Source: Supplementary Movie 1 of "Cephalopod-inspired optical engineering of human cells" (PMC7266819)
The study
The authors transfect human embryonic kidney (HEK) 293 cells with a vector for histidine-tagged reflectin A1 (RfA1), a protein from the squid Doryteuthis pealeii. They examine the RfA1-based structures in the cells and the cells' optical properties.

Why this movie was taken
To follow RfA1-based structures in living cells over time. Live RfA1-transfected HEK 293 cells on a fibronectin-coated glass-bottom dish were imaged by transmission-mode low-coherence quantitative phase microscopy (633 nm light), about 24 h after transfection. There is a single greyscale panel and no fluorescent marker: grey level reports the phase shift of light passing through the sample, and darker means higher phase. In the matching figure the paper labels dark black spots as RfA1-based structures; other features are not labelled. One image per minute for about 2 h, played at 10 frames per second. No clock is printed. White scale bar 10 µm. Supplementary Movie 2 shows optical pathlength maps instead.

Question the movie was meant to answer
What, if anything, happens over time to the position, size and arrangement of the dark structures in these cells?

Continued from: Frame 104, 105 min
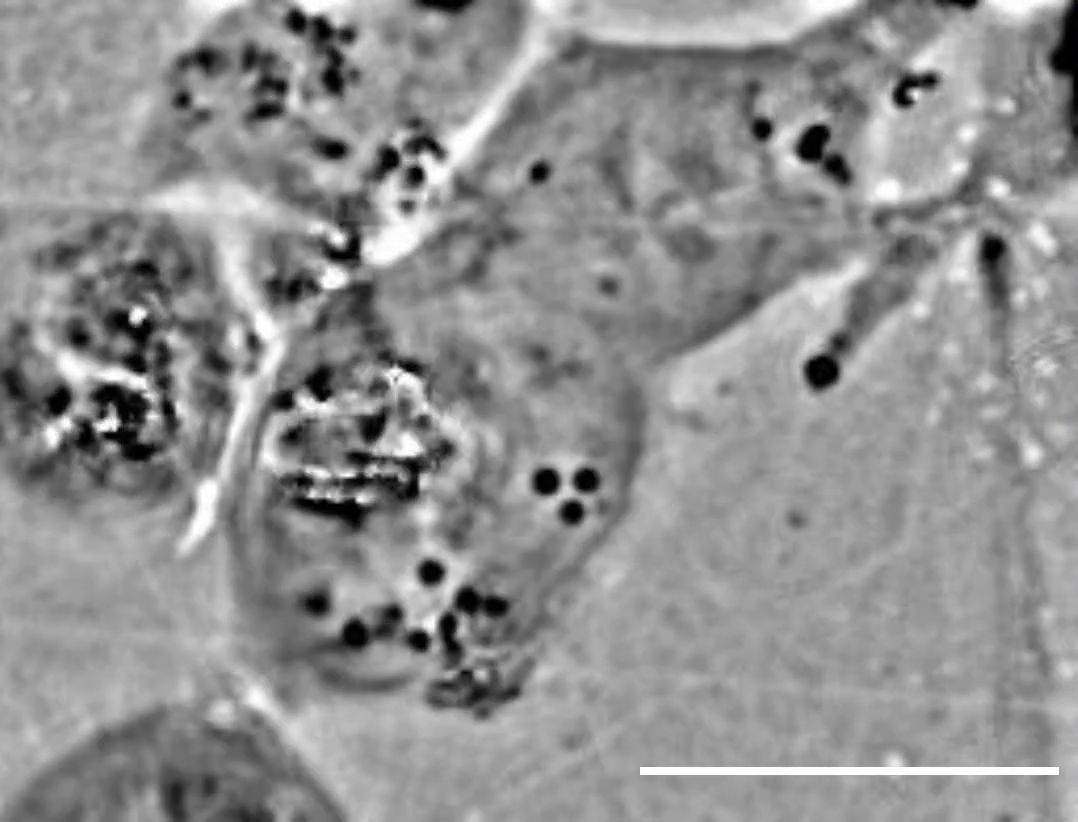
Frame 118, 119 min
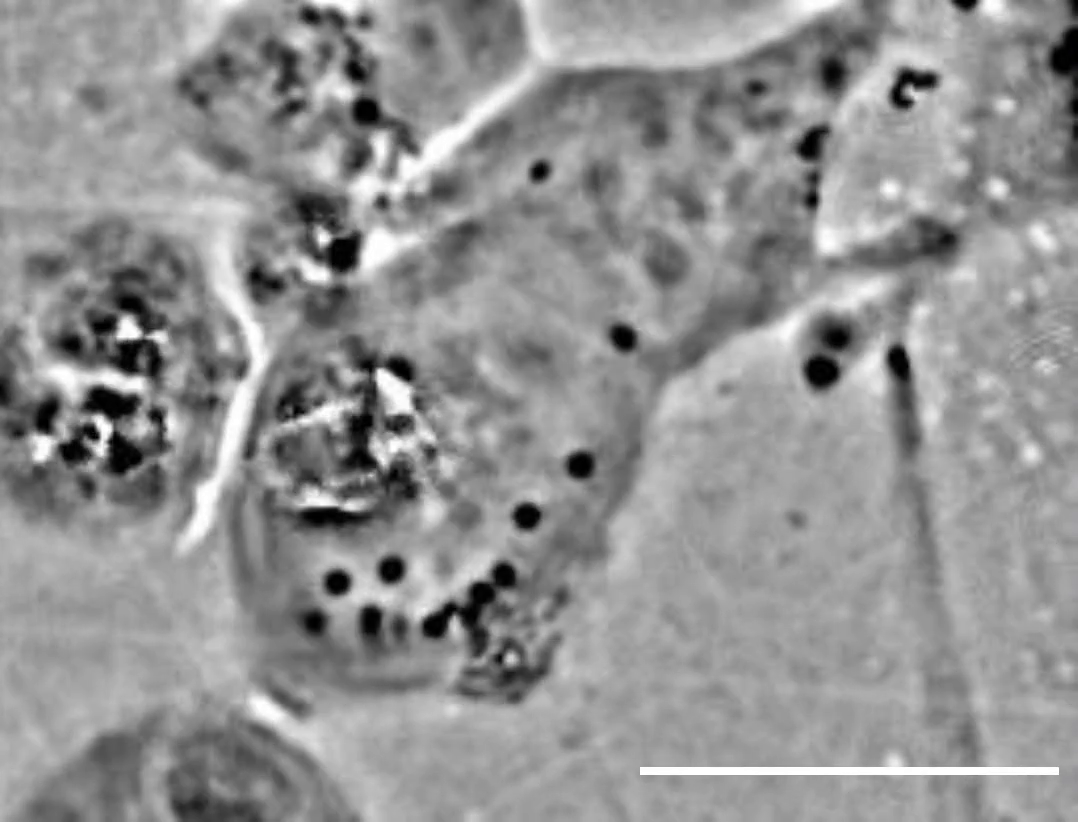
The large cell restarts its relay around the probable nucleus, but not in one direction. A dense body emerges from the granular junction by 110 min, waits a minute, then darts about 3.2 µm at 112–113 min. It runs back about 1.7 µm by 115 min, turns again and advances nearly 3 µm to the free-edge side by 118 min, where it stalls, about 5 µm from its start. With no other body on this stretch, its identity is fairly secure, so a run, a reversal and a second run fit opposing motors better than a steady flow. Along the free edge, the trio disperses by 107 min, briefly numbers four by 112 min, and then two touching bodies probably move on to the granular patch by 117 min. The lower-margin bodies respace. After two hours, I see clear redistribution but no demonstrated growth or fusion.

The upper-right cell pulls its right margin further in, leaving its bodies along a concave edge and the hooked cluster outside. Its strand shortens to a remnant beside the still stationary body, consistent with a retraction fibre that broke and left material on the substrate. A neighbouring cell's long process draws its dense tip back steadily, about 3.5 µm in 14 min, probably detached and pulled by its own tension.

The lower cell continues blebbing, with two lobes at 112 min.

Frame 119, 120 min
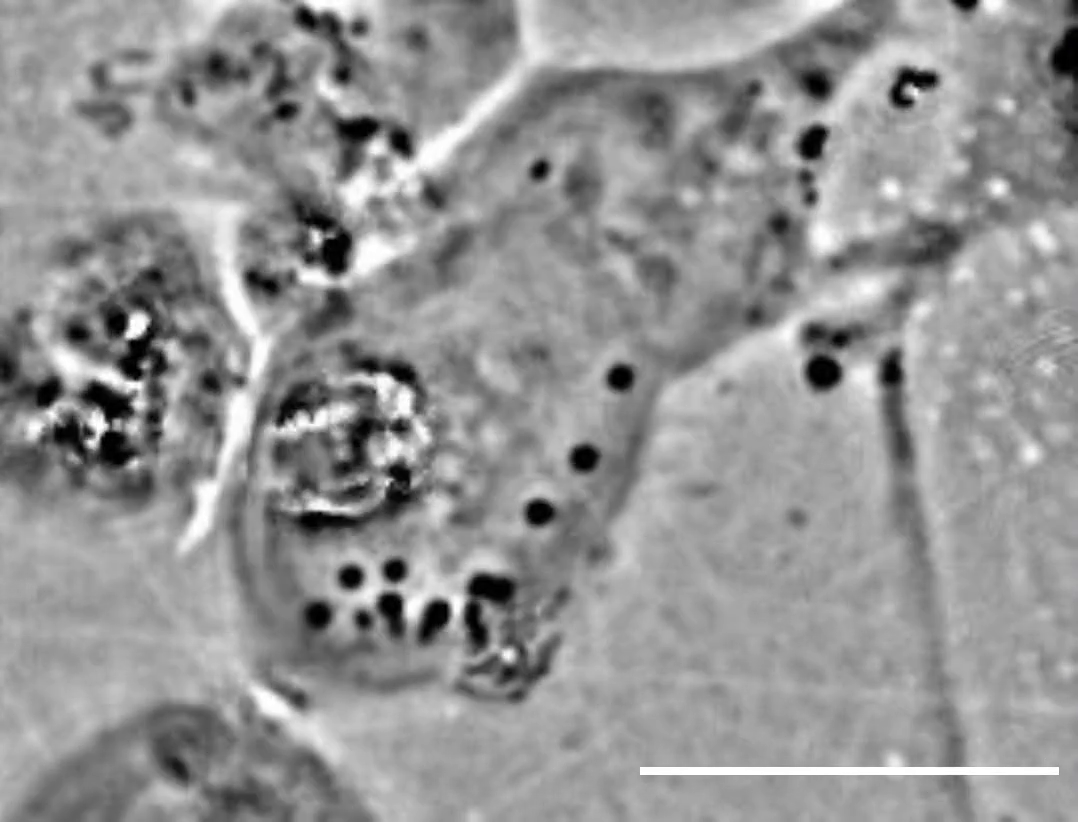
The large cell restarts the newest body in its relay: after slowing at the end of its run over the probable nucleus, it advances about 1 µm toward the lower margin in this minute. The next body along the free edge shifts only about 0.2 µm, so a shared flow is again less likely than motor transport with pauses. At the granular patch, two neighbouring bodies now lie end to end as a bar, but similar contacts have reopened all through the movie, so I would not call this fusion.

The upper-left cell rearranges its dense bodies, and a faint looped structure appears about 2 µm beyond its outer edge, possibly a membrane ruffle or thin protrusion; one frame cannot confirm it. The stationary body stays put, while the long process draws its tip back another 0.3 µm or so, matching its earlier steady retraction.

The movie ends with the dense bodies still being redistributed as discrete particles; whether each contains reflectin remains untested here.

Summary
Human cells expressing squid reflectin A1 held dense bodies, mostly 0.5–1 µm across, when filming began, so much of their assembly came earlier. For two hours the cells mainly rearranged these bodies. The large cell sent them one or two at a time from the granular junction around its probable nucleus (from about 6 min, most clearly at 20–39 and 110–119 min). It passed them along its free edge to the lower and left margins (42–47, 66–71 min), with reversals at 48–52, 86–89, 98 and 113–115 min. Runs, pauses and independent neighbours suggest intermittent motor transport. Bodies crowded and touched, then separated, as at 32–33, 56–60 and 75–80 min.

The cells also moved. Both margins of the large cell shifted about 4 µm toward the left cell, and its thick mottled oval about 6 µm; much of the oval's changing inner pattern is phase-recovery error. Intercellular gaps opened and closed, and the lower cell blebbed repeatedly. The upper-right cell, which may be a lobe of the large one because no seam divides them, thinned at its right margin from about 30 min and had clearly withdrawn it by about 90 min.

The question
Partly answered. Position clearly changes: bodies in the large cell travel several micrometres, often 1–2 µm in a minute and once about 3 µm, while a few elsewhere hardly move. Arrangement changes too: the granular junction and free-edge group at 33 min give way to separate pairs and rows at 60 and 89 min, then a spaced file and a lower-margin group at 120 min. Size shows no consistent change: sharply focused mobile bodies stay near 0.6 µm across throughout. One stationary body appears to enlarge, but once the cell has left it, its optical path shows little or no growth. Larger-looking masses repeatedly resolved into separate spots, so I saw no demonstrated growth or lasting fusion; the bar at 120 min is untested. One-minute sampling, overlap and focus changes leave identities uncertain, and without a label I cannot prove each body contains reflectin.

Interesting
1. The large cell's two-way traffic could mean that reflectin bodies, or organelles holding them, recruit microtubule motors. Vesicles carrying both kinesin and dynein show the same runs, pauses and reversals (PMC10662051). Liquid reflectin A1 droplets fuse within minutes in a test tube (PMC11927725), so contacts that reopen suggest solid or membrane-wrapped bodies. Confidence is moderate. Tagging reflectin and tubulin, imaging every second and adding nocodazole or a dynein inhibitor would test it; staining for lysosomes and lipid droplets would test their identity.

2. Some immobile bodies may lie on the substrate. One stays within about 0.4 µm of its start, left behind by the large cell's edge and joined by a strand that the upper-right cell exposes at 95 min. A hooked cluster within that cell's outline at 0 min lies beyond its withdrawn edge at 120 min. They could be left behind on retraction fibres, as migrasomes are (PMC5674152), or be debris the cell had covered. Confidence is high for immobility, low for origin. Membrane and reflectin labels with confocal sections would distinguish these.

3. The lower cell blebs repeatedly from 24 min (notably 51, 62–68 and 112 min), with no dense bodies resolved in the lobes. Contractility, transfection stress or light damage could cause this. Confidence is high for blebbing, low for cause. Blebbistatin, viability dye and untransfected or less-illuminated controls would help.

